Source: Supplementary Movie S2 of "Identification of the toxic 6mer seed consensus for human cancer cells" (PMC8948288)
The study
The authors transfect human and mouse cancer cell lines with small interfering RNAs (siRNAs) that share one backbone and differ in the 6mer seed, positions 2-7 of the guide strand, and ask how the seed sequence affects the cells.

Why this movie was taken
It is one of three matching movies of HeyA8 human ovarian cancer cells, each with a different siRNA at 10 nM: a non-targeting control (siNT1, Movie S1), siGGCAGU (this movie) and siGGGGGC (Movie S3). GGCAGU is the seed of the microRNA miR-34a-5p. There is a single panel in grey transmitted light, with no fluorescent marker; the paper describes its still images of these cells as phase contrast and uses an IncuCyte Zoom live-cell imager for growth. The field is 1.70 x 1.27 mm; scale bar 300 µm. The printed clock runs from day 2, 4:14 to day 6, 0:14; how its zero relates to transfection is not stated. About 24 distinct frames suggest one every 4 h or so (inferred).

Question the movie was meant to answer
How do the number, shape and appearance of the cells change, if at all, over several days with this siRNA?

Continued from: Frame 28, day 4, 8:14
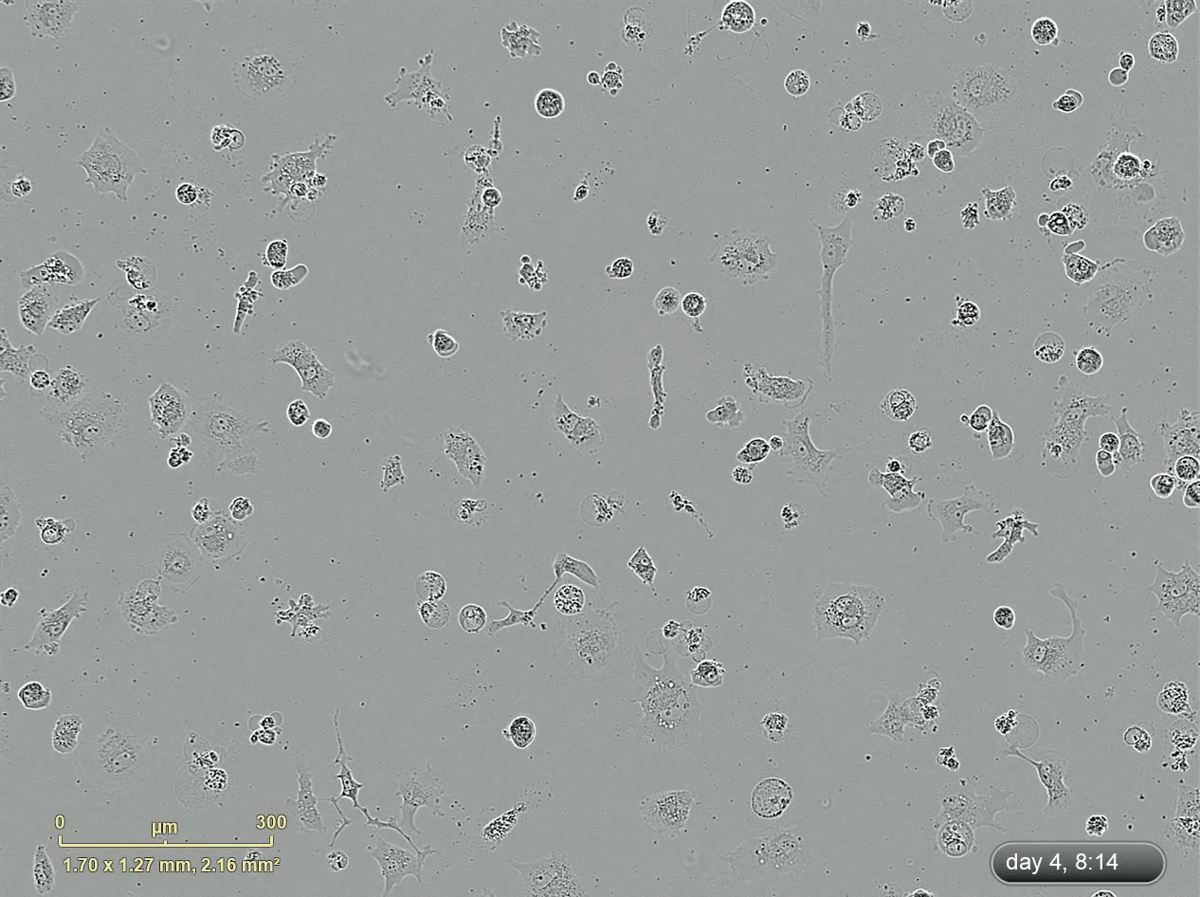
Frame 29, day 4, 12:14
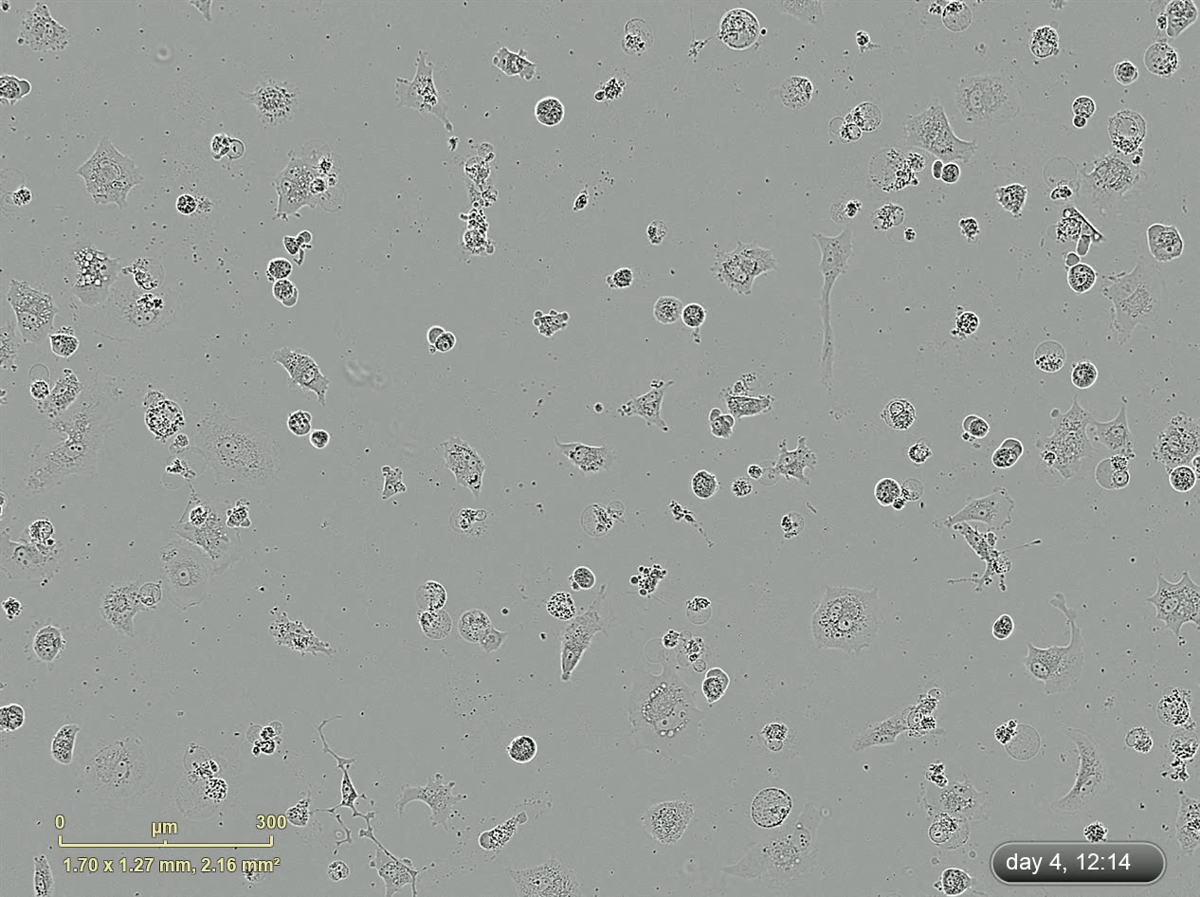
Attached cells keep losing their grip while deaths continue, again without visible net growth. Right of centre, a notched spread cell with a small dark body at its edge appears to contract into a sphere, and a neighbour shrinks to a spiky star, as actomyosin pulling on weakening adhesions would produce. At the right, two adjoining condensed bodies give way to one large pale bubble holding clumped granules, probably late membrane failure. An elongated cell above and left of centre breaks into a chain of blebbed fragments, consistent with apoptosis.

The tethered cell at upper right has released its tether and is fully round. In the trio below it, the slumped dome is unchanged, as a dead cell would be, while its round partner stays intact.

The strand left of centre is gone. A spindle cell and round bodies lie nearby, but I cannot trace them to its two ends, so division remains unproven. Some cells still regain adhesion: near the centre, a narrow beaded cell appears to re-spread into a star.

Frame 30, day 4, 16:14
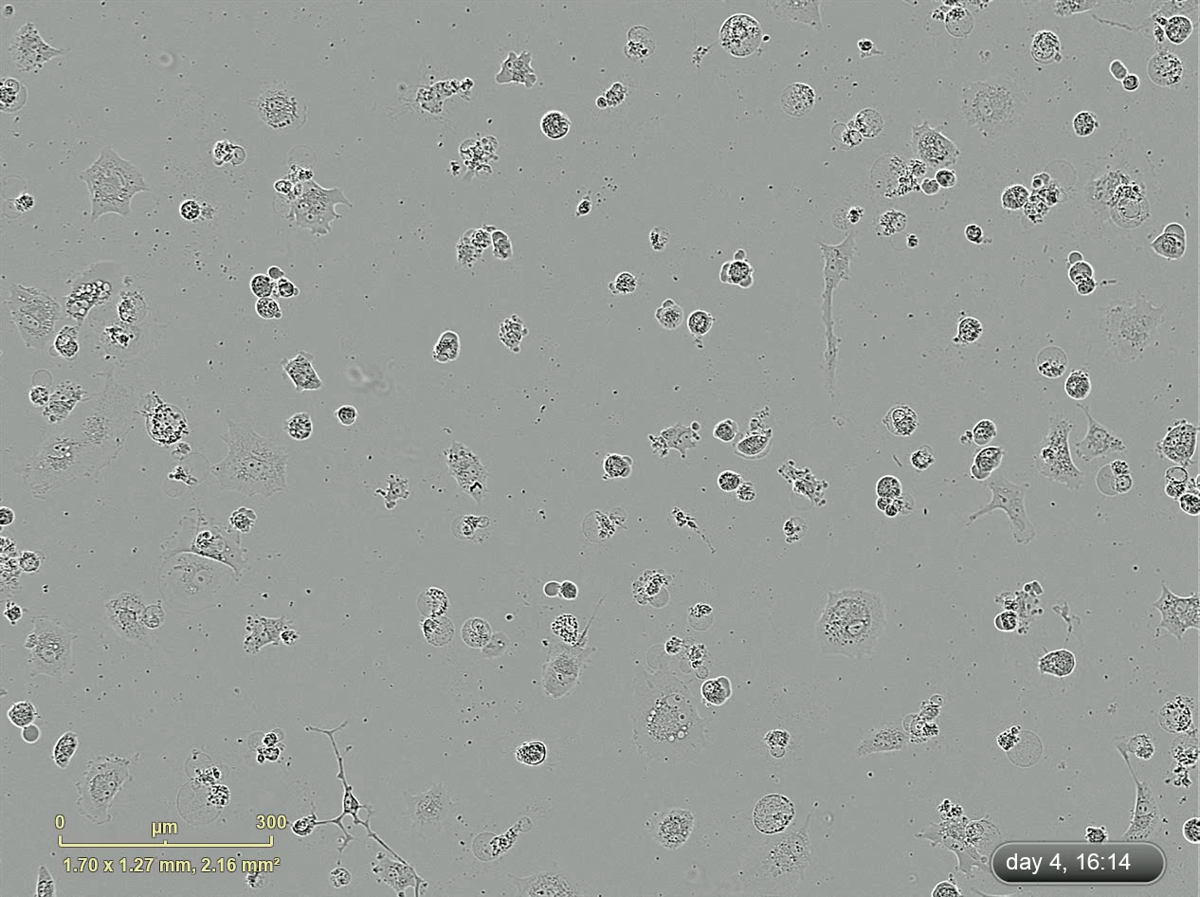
Spread cells continue to fail, sometimes going from attached to fragmented within 4 h, and still no clear daughter pairs offset the loss. Above and left of centre, a tailed, spread cell gives way to a string of blebbed fragments. Near the centre, a ragged spread cell draws into a lobed body, and a spiky star below and to its right becomes a lumpy remnant. Such rapid collapse fits apoptotic actomyosin contraction as adhesions fail, although no marker shows caspase activity. At upper right, a polygonal cell narrows and pushes out a large smooth bleb, probably where its membrane has detached from the cortex.

The arched cell at lower right rounds up but remains intact, so its fate is open. Others still control their shape: the spread cell at right becomes forked while its ragged neighbour breaks up, and the crescent-shaped cell at lower right becomes slender. The debris-carrying cell at upper left now looks smoother and pointed, with debris at its edge, so its ragged retraction was apparently reversible.

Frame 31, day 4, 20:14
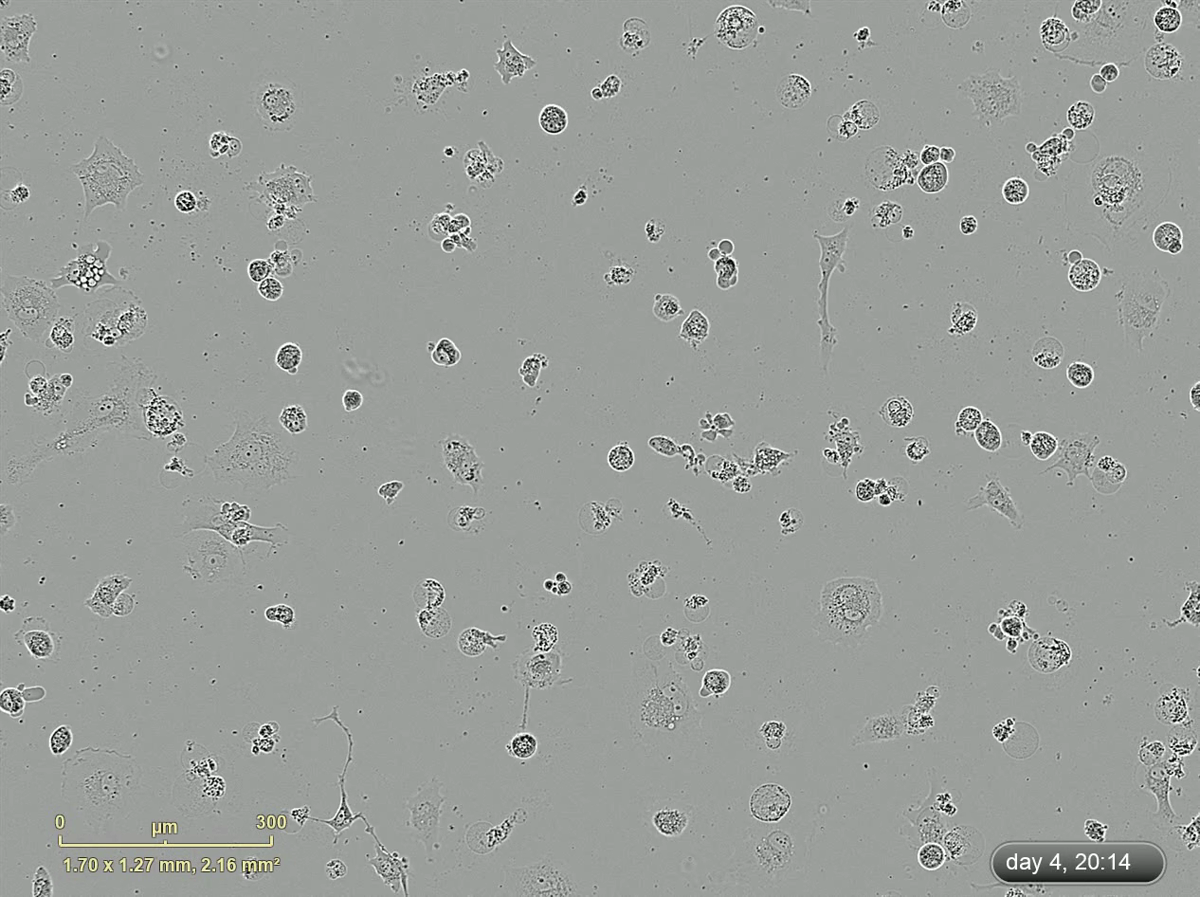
Cells keep losing adhesion while the remaining attached ones move and reshape, and still no division offsets the loss. At right, one of two neighbouring spread cells, probably the ragged one, contracts into a sphere, while the other stays star-shaped beside it. The forked cell below draws in its arms but stays attached. At upper right, the blebbed polygonal cell appears to become a smooth sphere, so its bleb did not mean immediate rupture; another round cell loses most of its large pale cap, probably by pulling the membrane back onto its actin cortex. Farther down, the arched cell that rounded up looks larger and less refractile, perhaps swelling as its membrane fails.

At left, one attached cell, packed with large vacuoles since about day 4, 12:14, still spreads on short arms, so endolysosomal stress has lasted at least 8 h without detaching it. Others flatten, including a broad cell at lower left. Low in the centre, a thin strand now joins a granular cell to a round body that was already there, so this is contact rather than division. The two-oval broad cell persists, keeping a binucleate state plausible.

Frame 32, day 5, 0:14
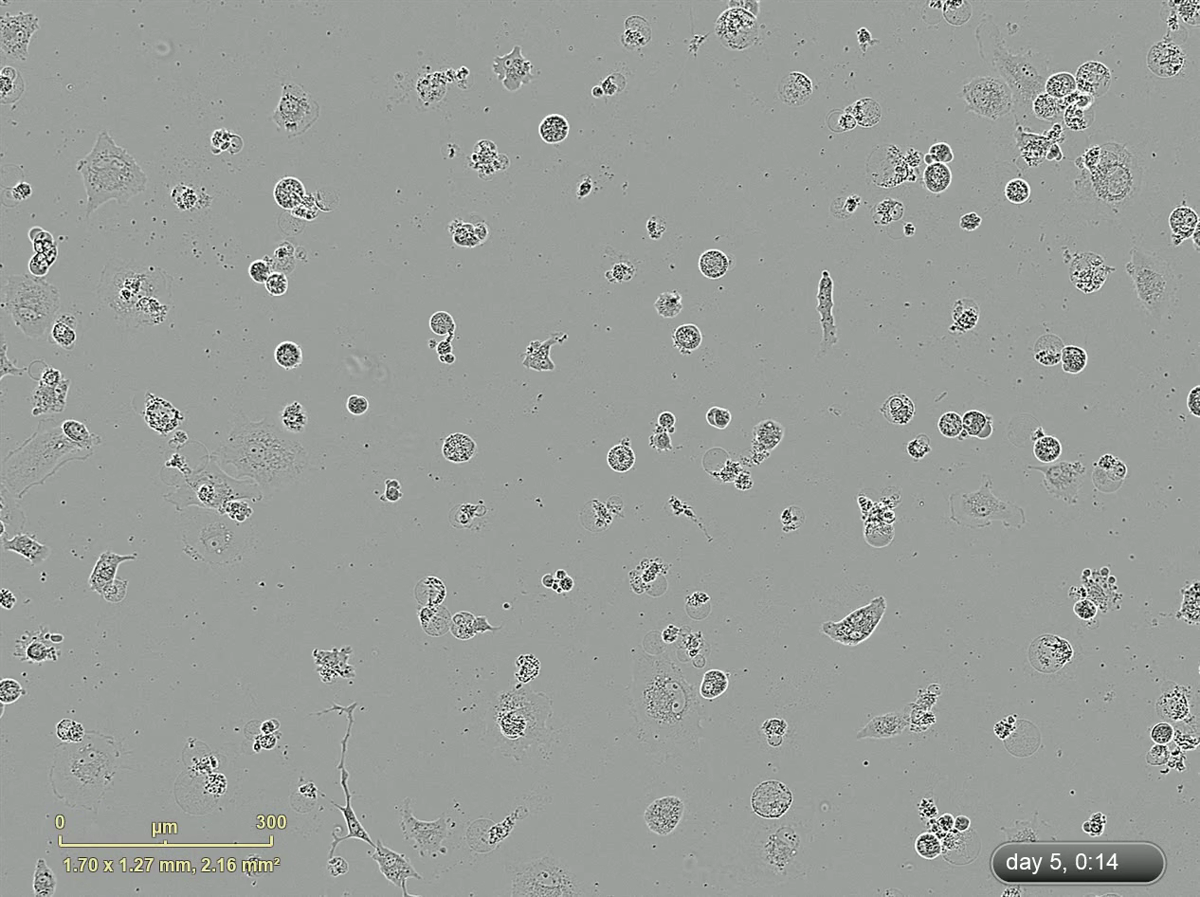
Contraction now reaches some of the longest-lasting survivors, while a few neighbours still spread, so loss continues without visible replacement. At upper left, the debris-carrying cell, probably binucleate, pulls in completely and becomes a refractile sphere beside its clump. The broad two-oval cell right of centre pulls in its thin margin and becomes a thick, refractile crescent. It retracts as one body, which again favours a single binucleate cell over two overlapping ones. Above it, the long slender cell shortens into a beaded rod. Actomyosin pulling against weakening adhesions would explain all three, though any could still re-spread, as others have.

Between the last two, a ragged cell gives way to a lobed cluster with a large pale dome, probably late membrane failure. At left, the vacuole-filled cell no longer spreads and a contracted chain of clear lobes lies nearby; this is probably the same cell, but it keeps a sharp refractile edge, so its death is not shown.

At right, the forked cell instead flattens into a broad, smooth-edged sheet, which requires actin assembly and new adhesion. Low in the centre, the strand has vanished and the granular cell is widely spread, again fitting transient contact rather than division.

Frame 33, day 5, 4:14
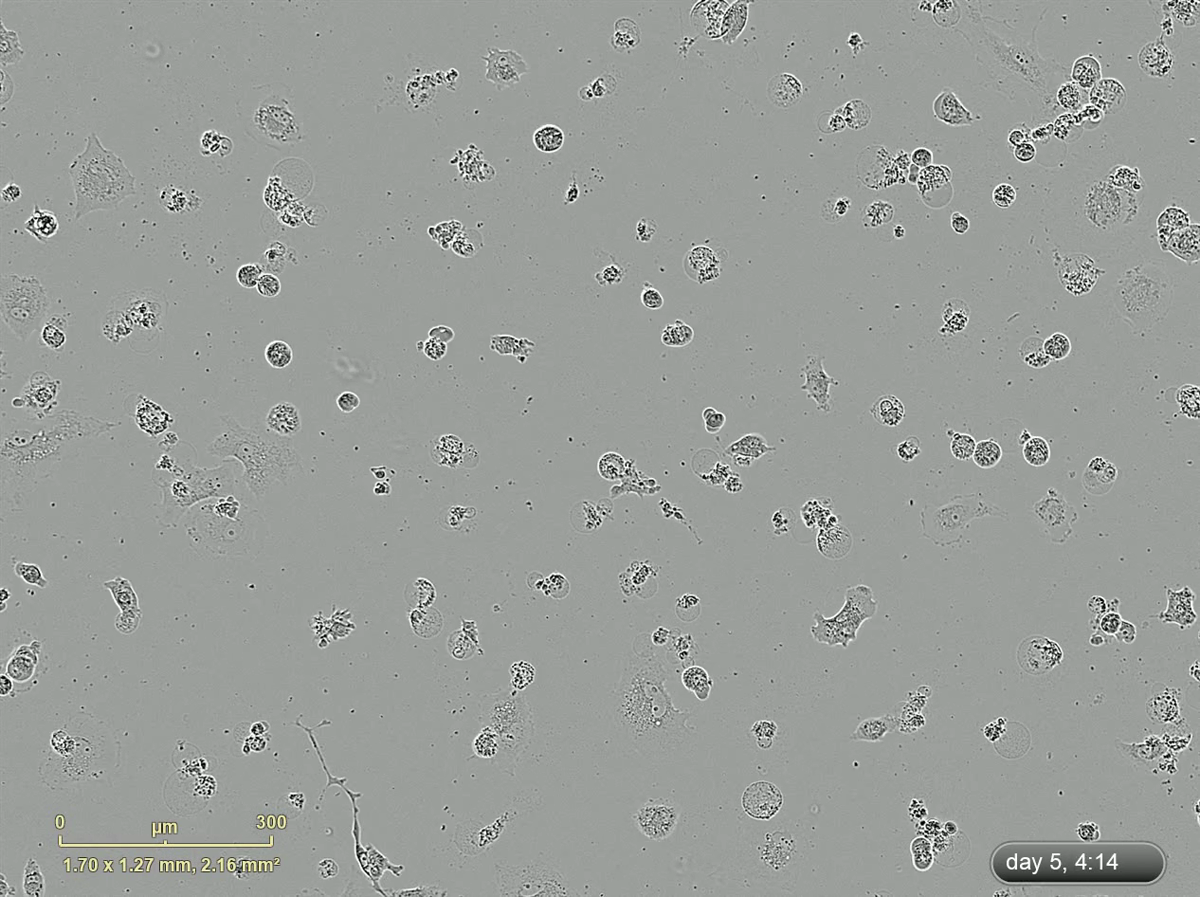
Two contracted survivors regain adhesion, so their shortening was not a commitment to death. Right of centre, the crescent-shaped cell pushes out a thin lobe at one end while the rest stays thick. The beaded rod above it has apparently given way to a shorter, broader, spiky cell about 100 µm away; if it is the same cell, it can still crawl. Both changes need actin assembly and new substrate contacts. The forked cell and its neighbour at right also stay flat, and a cell above them widens into a disc.

Meanwhile, rounded cells continue to fail. The debris-carrying cell at upper left, which survived at least a day and a half of retracting and re-spreading, now ends: within 4 h of rounding it forms a large pale bubble with its granules left to one side. A round cell at upper right does the same, and another above centre swells inside a pale rim, all consistent with late membrane failure. A polygonal cell at upper right contracts. The long branched cell at lower left shifts its body and draws out a thin beaded process that still joins it, probably an end that retracts poorly. No division is evident, so survival still does not become growth.

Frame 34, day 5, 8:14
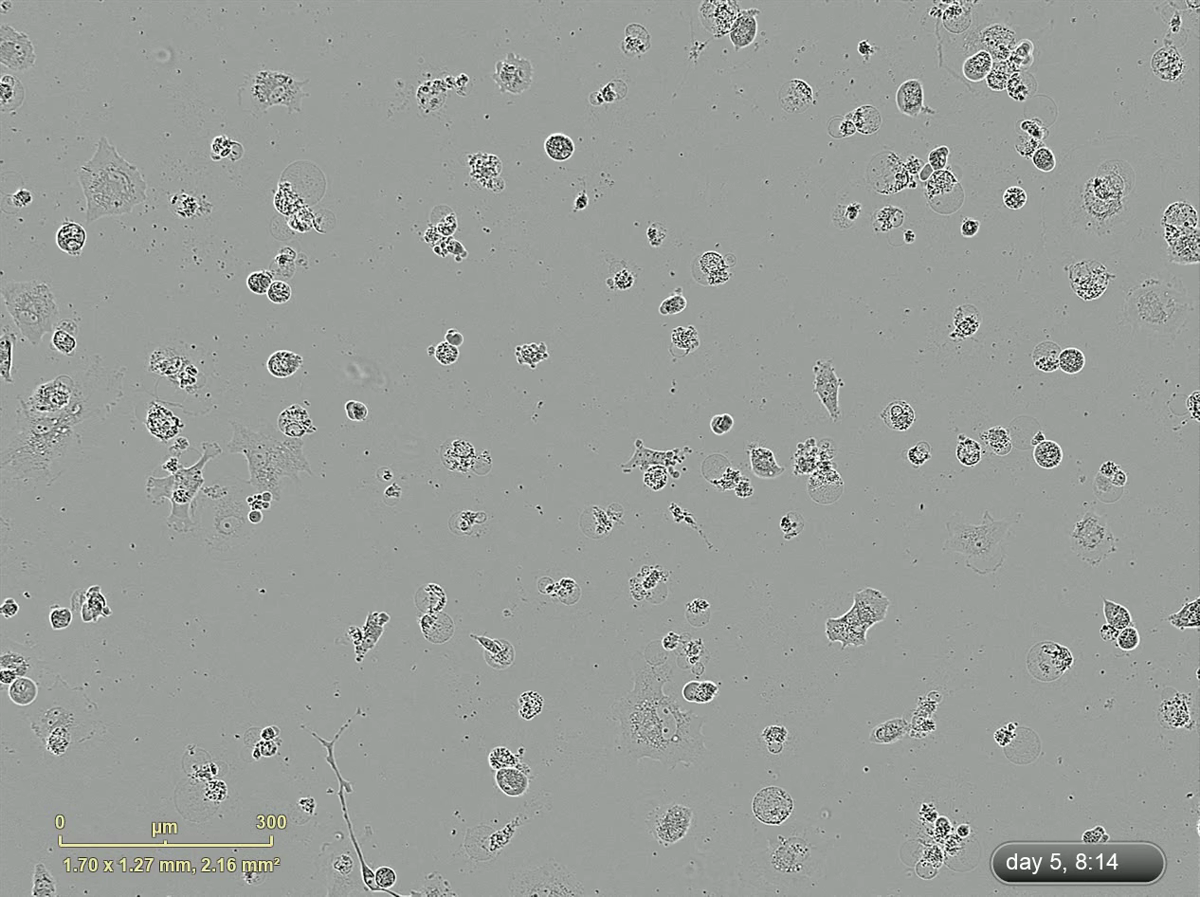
Rounding and membrane failure continue, while the remaining spread cells still crawl and reshape, again with no clear daughter pairs. Low in the centre, the widely spread granular cell appears to contract into a round body beside the one it had been touching. At left, the contracted vacuole-filled cell draws in its last spikes and becomes a sphere that keeps a bright rim, so its stress has ended in detachment but not yet in rupture. Both fit actomyosin pulling on weakening adhesions, so rounding still threatens cells that have survived this long.

In the pair of round cells right of centre, one loses its refractile rim and turns ragged while its partner stays bright. Above and left of them, a lobed cell loses its rim beside a pale bubble, again suggesting late membrane failure. A short rod left of centre breaks into blebs, as in apoptosis.

The polygonal cell at upper right rounds further yet appears to shift about 70 µm, trailing a tail, so its contraction has not ended motility. The spiky survivor right of centre narrows, and the two flat cells at right remain attached with altered edges.

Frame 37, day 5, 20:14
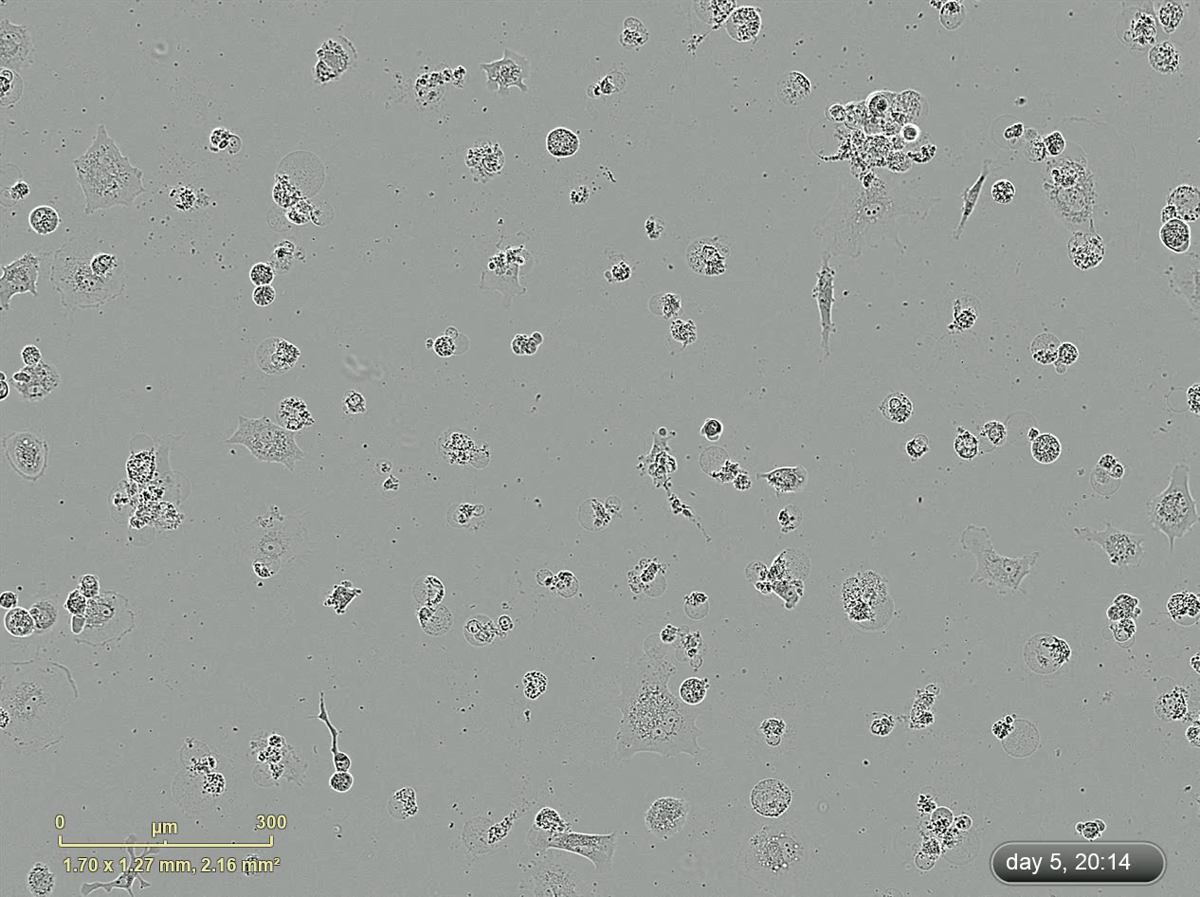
Surviving cells now pull dead neighbours together, probably because sticky remnants attach to them as they crawl and contract; engulfment cannot be judged here. At upper right, scattered bodies gather into one large heap by 16:14, with a very thin, spread cell beneath it. At left, nearby bodies also collect into a clump. At lower left, the long beaded cell shortens and draws a round body about 150 µm along, so its thin processes still transmit force.

The broad, two-oval survivor right of centre collapses by 12:14 and then gains a pale bubble, so its re-spreading gave only brief respite. Low in the centre, a rounded cell appears to flatten again beside its round neighbour.

Near the spiky survivor, one cell seen at 12:14 is followed by two spindles at 16:14, both still attached and shifting. They already lie about 280 µm apart, so daughters would have had to divide and each travel at least 140 µm within 4 h; a newcomer, or a rounded neighbour that re-spread, is more likely. The area held by flat cells stays near a third of its day 2, 4:14 value.

